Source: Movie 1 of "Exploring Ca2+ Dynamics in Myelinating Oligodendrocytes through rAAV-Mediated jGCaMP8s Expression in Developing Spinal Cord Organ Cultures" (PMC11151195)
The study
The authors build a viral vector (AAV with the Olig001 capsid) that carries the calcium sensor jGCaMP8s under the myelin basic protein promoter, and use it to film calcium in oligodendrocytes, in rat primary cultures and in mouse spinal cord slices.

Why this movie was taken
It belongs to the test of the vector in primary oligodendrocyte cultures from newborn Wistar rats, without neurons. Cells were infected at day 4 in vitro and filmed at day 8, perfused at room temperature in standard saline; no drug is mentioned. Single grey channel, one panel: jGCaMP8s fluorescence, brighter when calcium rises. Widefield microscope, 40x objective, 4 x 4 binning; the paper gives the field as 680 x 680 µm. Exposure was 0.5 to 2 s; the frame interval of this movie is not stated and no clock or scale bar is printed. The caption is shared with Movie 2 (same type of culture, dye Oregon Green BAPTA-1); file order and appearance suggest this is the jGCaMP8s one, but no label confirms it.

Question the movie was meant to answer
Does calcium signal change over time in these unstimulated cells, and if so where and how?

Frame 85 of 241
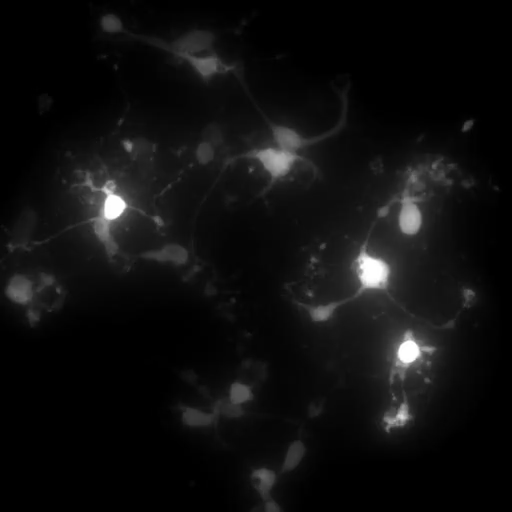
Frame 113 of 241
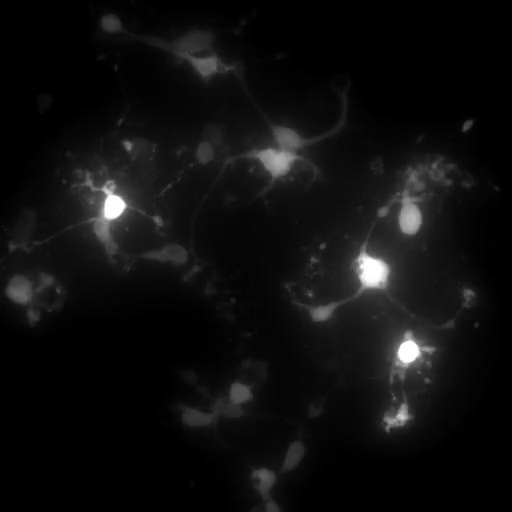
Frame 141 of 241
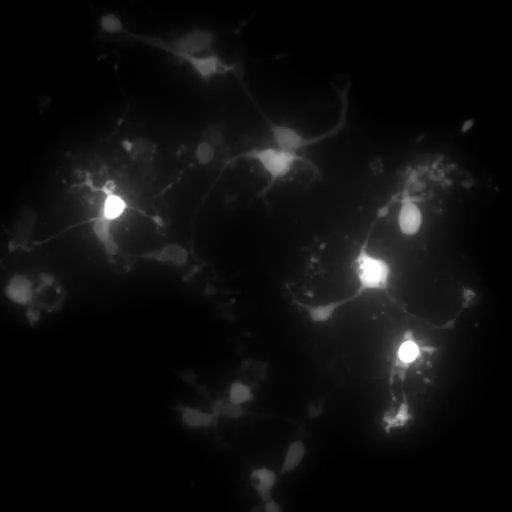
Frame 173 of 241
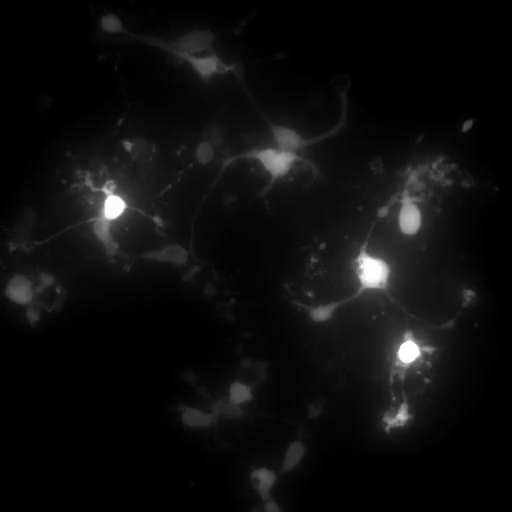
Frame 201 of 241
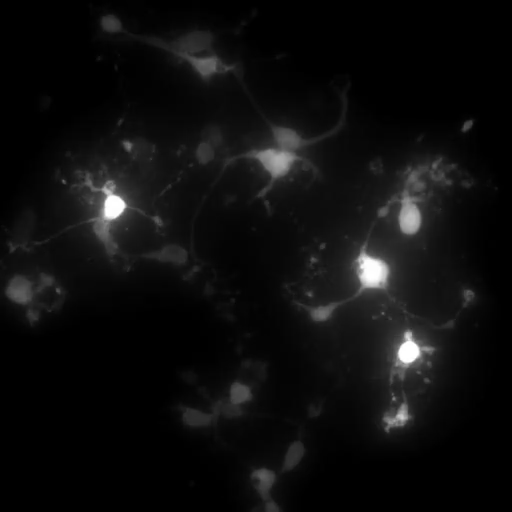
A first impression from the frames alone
One cell raises calcium in different branches in turn, each with its own recovery speed. Seen: the spot beside the soma lights near frame 70 and fades slowly until about 180. The near part of the long process rises at 157-165 and is back by 181. The short process almost doubles at 186-197 and is still clearly raised at 222. The far end of the long process brightens at 213-217 while its near part stays low. Soma changes stay within a few percent. Established: thin processes with local pumps and stores can isolate calcium. Inference: each branch may have its own mix of entry, release and clearance, so one oligodendrocyte could regulate future sheaths independently. The large difference in recovery between branches of one cell is not explained by the background.

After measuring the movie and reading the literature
Branches of one oligodendrocyte light up separately
In one neuron-free culture, five places on or beside one myelin-forming cell brighten at different times and for different lengths of time, which is already known behaviour; the movie does not show that each branch has its own recovery speed.

What is missing comes first. A recovery speed belonging to each branch needs repeated events per branch, a static label and blockers. Only one of five sites gave two events, and these differed in duration. The rest cannot be tested here.

An oligodendrocyte has many branches, and it matters whether calcium in one can act apart from the others. In this one cell the brightenings are real. The spot beside the lower soma doubles at frame 70 and is half-decayed at 113. The near long process rises 43-50%, peaks at 165 and is half-decayed six or seven frames later. The short process doubles at its outer end by about 193 and keeps 69% of that rise at the last frame. The far long process rises at 215 while its near part stays flat. A fifth site, missed by the first reader, rises 48% at 183. No shift or focus step accompanies them. At about 2 s per frame, inferred from the figure, they last from roughly 20 s to more than 90 s.

Whether the soma joins in cannot be told. Its near edge rises 10-12% with two events and not in the manner of scattered light, but in all three events tested the change stops at a compression-block boundary. Compression also turns slow decays into steps.

Separate timing and unequal duration are seen; cause is not. A slow fall may be continued entry as well as slow removal. The spread among this cell's sites is not unusual for the field (p = 0.16, 98 events), though with four sites this is a weak test. Three of four repeat sites elsewhere did keep roughly the same width, which favours the reader's idea but is too few. Membership is uncertain too: the spot has no visible link to the soma, and beads at the far end brighten slightly with the far process.

The source paper covers much of this. Figure 2c' shows this spot, and two Figure 2D traces fit the near long process (r = 0.98) and the spot (r = 0.96) better than the cells their arrows mark, judged from hand-read curves. The text reports heterogeneous duration among processes, and Figure 4K appears to overlay processes of single slice cells. Rui et al. 2020 had shown separate transients in five segments of one neuron-free cell with an unchanged soma. What is left is the length and unevenness of the events within one cell. I judge the finding to be known local signalling.

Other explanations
1. Branch-specific pumps and stores set a characteristic recovery (about 8%). For: near long process half-decays in 6-7 frames from peak, spot in about 40. Against: 1 of 1 site with repeats differs; prolonged entry looks like slow clearance. Field repeats, 4 sites: 3 agree roughly (23/23, 17/17, 14/17), 1 does not (48/13); the three agreements favour this rival, but n is too small (rank correlation -0.32, p = 0.68).
2. At least one site belongs to another cell (about 35%). For: the spot has no visible link to the soma; the far long end runs into beads, and some beads brighten a little with it at 215-230 (196,268: 36.7 to 40.6). Against: short and near long process join the lower soma.
3. Focus, movement or thickness (under 5%): no shift or sharpness step; no static label, so not excluded for small changes.
4. Codec artefact: rejected for the main events (+43 to +100%), accepted for soma changes and slow decay shapes. Published traces that match two sites keep the same fast/slow contrast.
5. Larger events simply last longer: paper r = 0.67; here Spearman 0.19, p = 0.15, so not supported in this movie.

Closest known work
PMC7438061 (Rui et al. 2020, opened): neuron-free rat oligodendrocytes; spontaneous transients in small process segments; Fig 1B traces five segments and the unchanging soma of one cell; dependence on external calcium, store-operated entry and stores. Same: separate segments of one cell, no neurons. Differs: events of a few seconds, fluo-4, no comparison of recovery. Left as new: only the length (tens of seconds to over 90 s) and its unevenness within one cell, n = 1, and the source paper already plots long, uneven events. 
PMC10767123 (opened): local process transients in culture, soma events rarer. 
PMC11151195 (source, opened). 
PMC10709653 (abstract only): OPC process microdomains.

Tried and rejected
Soma co-activation: I first read the soma-edge rise as likely real because it does not behave like halo; the block-edge test shows a codec boundary in all 3 events, so I withdraw it. Drift and focus: not the cause (1, 28). Within-cell excess spread: p = 0.16 (28). Per-site duration from field repeats: n = 4, inconclusive (14). Amplitude-duration link: not significant (14). Far-end ownership: beads brighten weakly, undecided (35). Yellow trace: unmatched (18). Papers on branch-specific recovery: none found in 7 searches (10, 11, 25, 26, 29-31), and the well-known zebrafish and internode calcium papers did not come up, so absence means little.

